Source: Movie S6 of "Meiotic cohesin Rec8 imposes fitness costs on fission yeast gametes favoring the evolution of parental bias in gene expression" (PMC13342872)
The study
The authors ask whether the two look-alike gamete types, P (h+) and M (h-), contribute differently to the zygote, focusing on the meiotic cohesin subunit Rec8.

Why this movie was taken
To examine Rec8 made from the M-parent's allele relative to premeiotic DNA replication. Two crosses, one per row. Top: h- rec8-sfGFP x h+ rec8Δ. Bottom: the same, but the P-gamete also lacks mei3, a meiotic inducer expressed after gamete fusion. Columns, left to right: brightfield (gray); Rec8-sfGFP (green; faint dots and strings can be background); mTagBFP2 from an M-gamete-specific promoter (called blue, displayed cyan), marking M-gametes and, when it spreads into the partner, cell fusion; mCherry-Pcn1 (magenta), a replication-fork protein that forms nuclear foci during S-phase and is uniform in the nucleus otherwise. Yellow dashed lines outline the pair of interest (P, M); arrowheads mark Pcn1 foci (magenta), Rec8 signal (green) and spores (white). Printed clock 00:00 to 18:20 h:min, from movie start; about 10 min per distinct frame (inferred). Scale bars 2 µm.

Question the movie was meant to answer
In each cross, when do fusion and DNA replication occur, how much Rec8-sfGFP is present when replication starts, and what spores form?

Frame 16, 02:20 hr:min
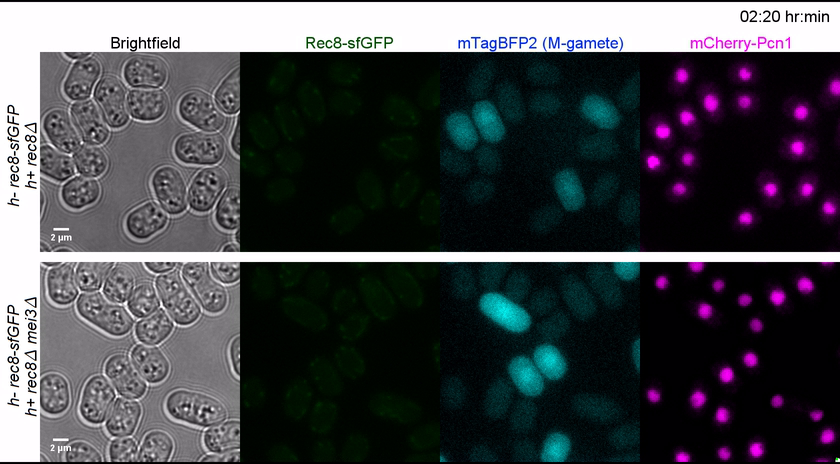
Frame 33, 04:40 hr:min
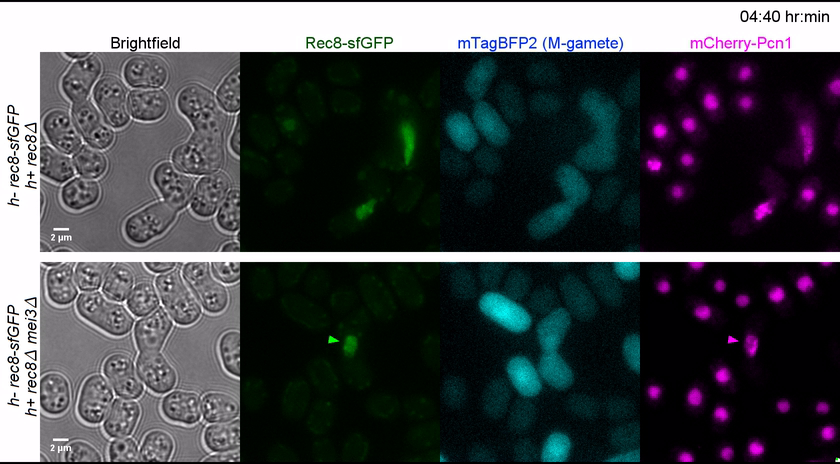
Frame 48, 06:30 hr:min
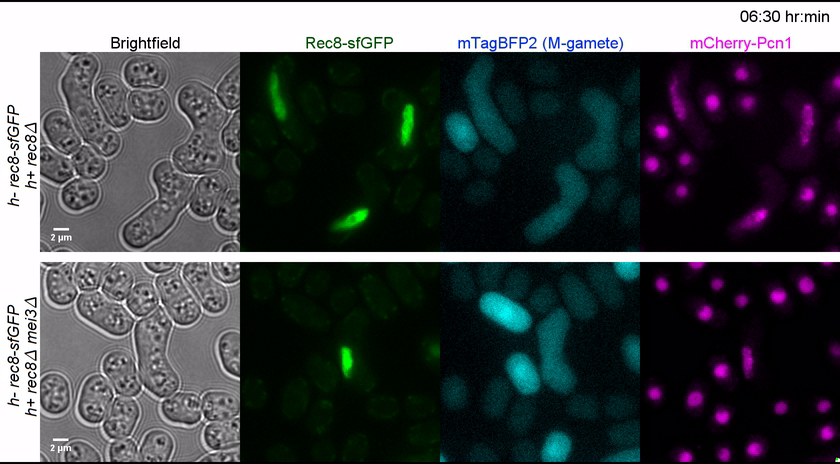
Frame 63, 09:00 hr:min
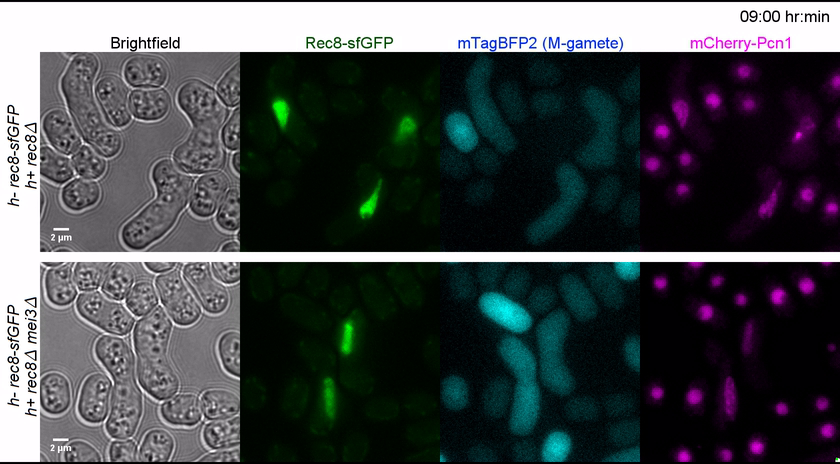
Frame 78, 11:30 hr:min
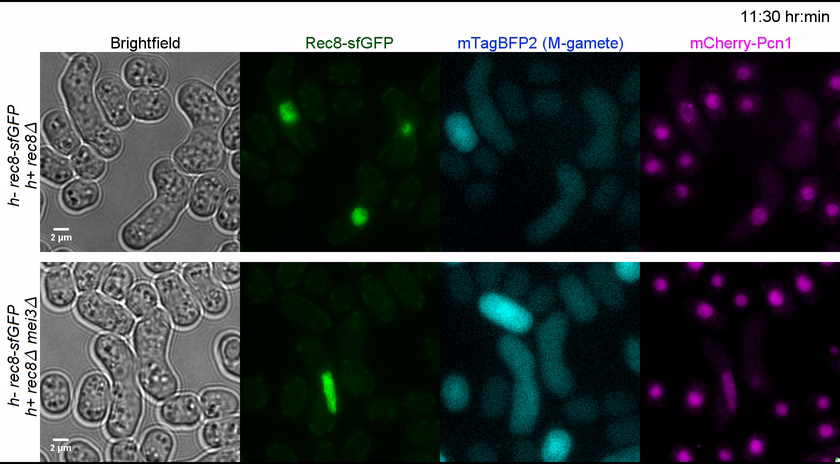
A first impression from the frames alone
Removing P's mei3 goes with later S-phase, so M-derived Rec8 fills the zygotic nucleus before replication and four spores follow. Seen: three upper zygotes show Pcn1 foci or patches about 20-30 min after mTagBFP2 mixing, with weak Rec8. Two lower zygotes show them after about 50 and 60 min, with Rec8 throughout a joined nucleus. Known: cohesin must generally be present during replication to make cohesion. Inference: the M allele is functional but late, so the parental asymmetry is one of timing, and losing a meiotic inducer rescues rather than harms. Only five zygotes at 10-min sampling.

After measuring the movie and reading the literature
Later DNA copying lets late cohesin arrive
When one yeast parent lacks the meiosis trigger mei3, the zygote copies its DNA about half an hour later and usually has more of the other parent's late-made cohesin by then; the source paper reports this as its own planned experiment.

Two limits come first. Nothing here delays S-phase except by deleting mei3, so the movie cannot prove that timing causes the rescue. And the Rec8 contrast is weaker than the first reader wrote.

Fission yeast zygotes normally copy their DNA soon after the gametes fuse. In this movie patchy Pcn1 appears 20-30 minutes after fusion in 3 of 3 zygotes with mei3 intact, and after 50 and 60 minutes in 2 of 2 whose P parent lacks it. One control interval is uncertain by a missing frame. Rec8 at onset averages about 1.4 times higher in the mei3-deleted row, but only 1 of 2 of those zygotes exceeds every control. Background matches between rows, so display scaling is an unlikely cause.

Extra time, not faster production, accounts for the gain. Thirty minutes after fusion the mei3-deleted zygotes read 25 and 13, the controls 33, 26 and 63. One accumulates Rec8 more slowly, so I do not claim an unchanged schedule. The marked mei3-deleted zygote makes four spores and its neighbour about four unequal ones; no control makes four clear ones by the end. That overstates the defect, because most asci of the control cross segregate accurately (Fig. 2G).

Movie S5 repeats the control arm in one zygote: foci at about 30 minutes, with little Rec8 in the P nucleus. No second movie has the mei3 deletion.

The paper reports all of this as a planned test: 35 minutes' delay with no overlap between crosses in n = 30 (Fig. S4K), 38% more Rec8 at S-phase, rescue of segregation, and no rescue without rec8 (Figs 2E-G). Early and late promoters driving Rec8 support the timing view without touching mei3 (Fig. S4G). The nearest independent paper I opened shows that Mei3 drives zygotic G1-S entry (PMC7815208).

One detail is visible, even in Fig. 2E, but not discussed in passages I read. In 3 of 4 mei3-intact zygotes counted, the two nuclei were still separate or just touching at onset and the P nucleus held about half the Rec8 of the M nucleus; in 2 of 2 mei3-deleted zygotes they had joined. The delay might thus favour P chromosomes more than a whole-cell average shows. The numbers are seen; any effect on cohesion is untested, and one control goes against it.

Verdict: real observation, supported interpretation, already in the source paper; low interest as a discovery.

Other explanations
1. Faster M-allele Rec8 production when P lacks mei3. Against: at 30 min both mei3-deleted zygotes (25.3, 12.7) lie at or below the controls (33, 26.1, 63.4), with matched row background. About 0.03.

2. Reduced mei3 dose changes the Rec8 programme or meiosis in other ways. For: one of two mei3-deleted zygotes accumulates Rec8 more slowly; mei3 was the only lever. Against: no rescue without rec8 (Fig. 2G); early promoters rescue without touching mei3 (Fig. S4G). About 0.15 as a contributor.

3. Chance or selected examples. For: 3 against 2; Rec8 ranges overlap; none of three upper zygotes makes four clear spores, although most asci of that cross segregate accurately (Fig. 2G). Against, for timing: Fig. S4K. About 0.03 for timing; for spore number as shown here, likely.

4. Display scaling. Against: backgrounds match, and intervals do not depend on it. About 0.02.

5. Order of nuclear fusion and S-phase (novel case): a possible contributor, not an exclusive rival.

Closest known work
PMC13342872 (opened): the source; same cross, movie, measurement and conclusion with n = 30. Nothing in the main claim is left as new.

PMC7815208 (opened by passages): nearest independent paper. Mei3 drives zygotic G1-S entry independently of Mei2 and Pat1; mei3-null zygotes arrest in G1. Same gene-to-S-phase link; differs in full loss rather than one-parent deletion, and the passages read do not concern Rec8.

PMC3673945 (abstract only): mal3 mutants start meiosis before completing karyogamy; related to nuclear-fusion order, no Rec8 dosage.

PMC8061692 (abstract only): live atlas of meiotic proteins.

Left as possibly new: only the unremarked P-nucleus shortfall and its relation to nuclear fusion.

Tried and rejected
Whole-box integrated Rec8: spoiled by drawn arrowheads and a bright neighbour, replaced by Pcn1-nucleus means. My first-draft statement that Rec8 follows its 'usual schedule' after mei3 deletion: withdrawn, since one of two zygotes is slower. Slower Rec8 as a finding: not kept, n = 2, and the other zygote (25.3) nearly ties a control (26.1). Longer Rec8 persistence in the upper row: not pursued, three zygotes in one field and a neighbour in a lower box. Brightfield step near 15:10-16:00: contrast change, outside frames 27-58.

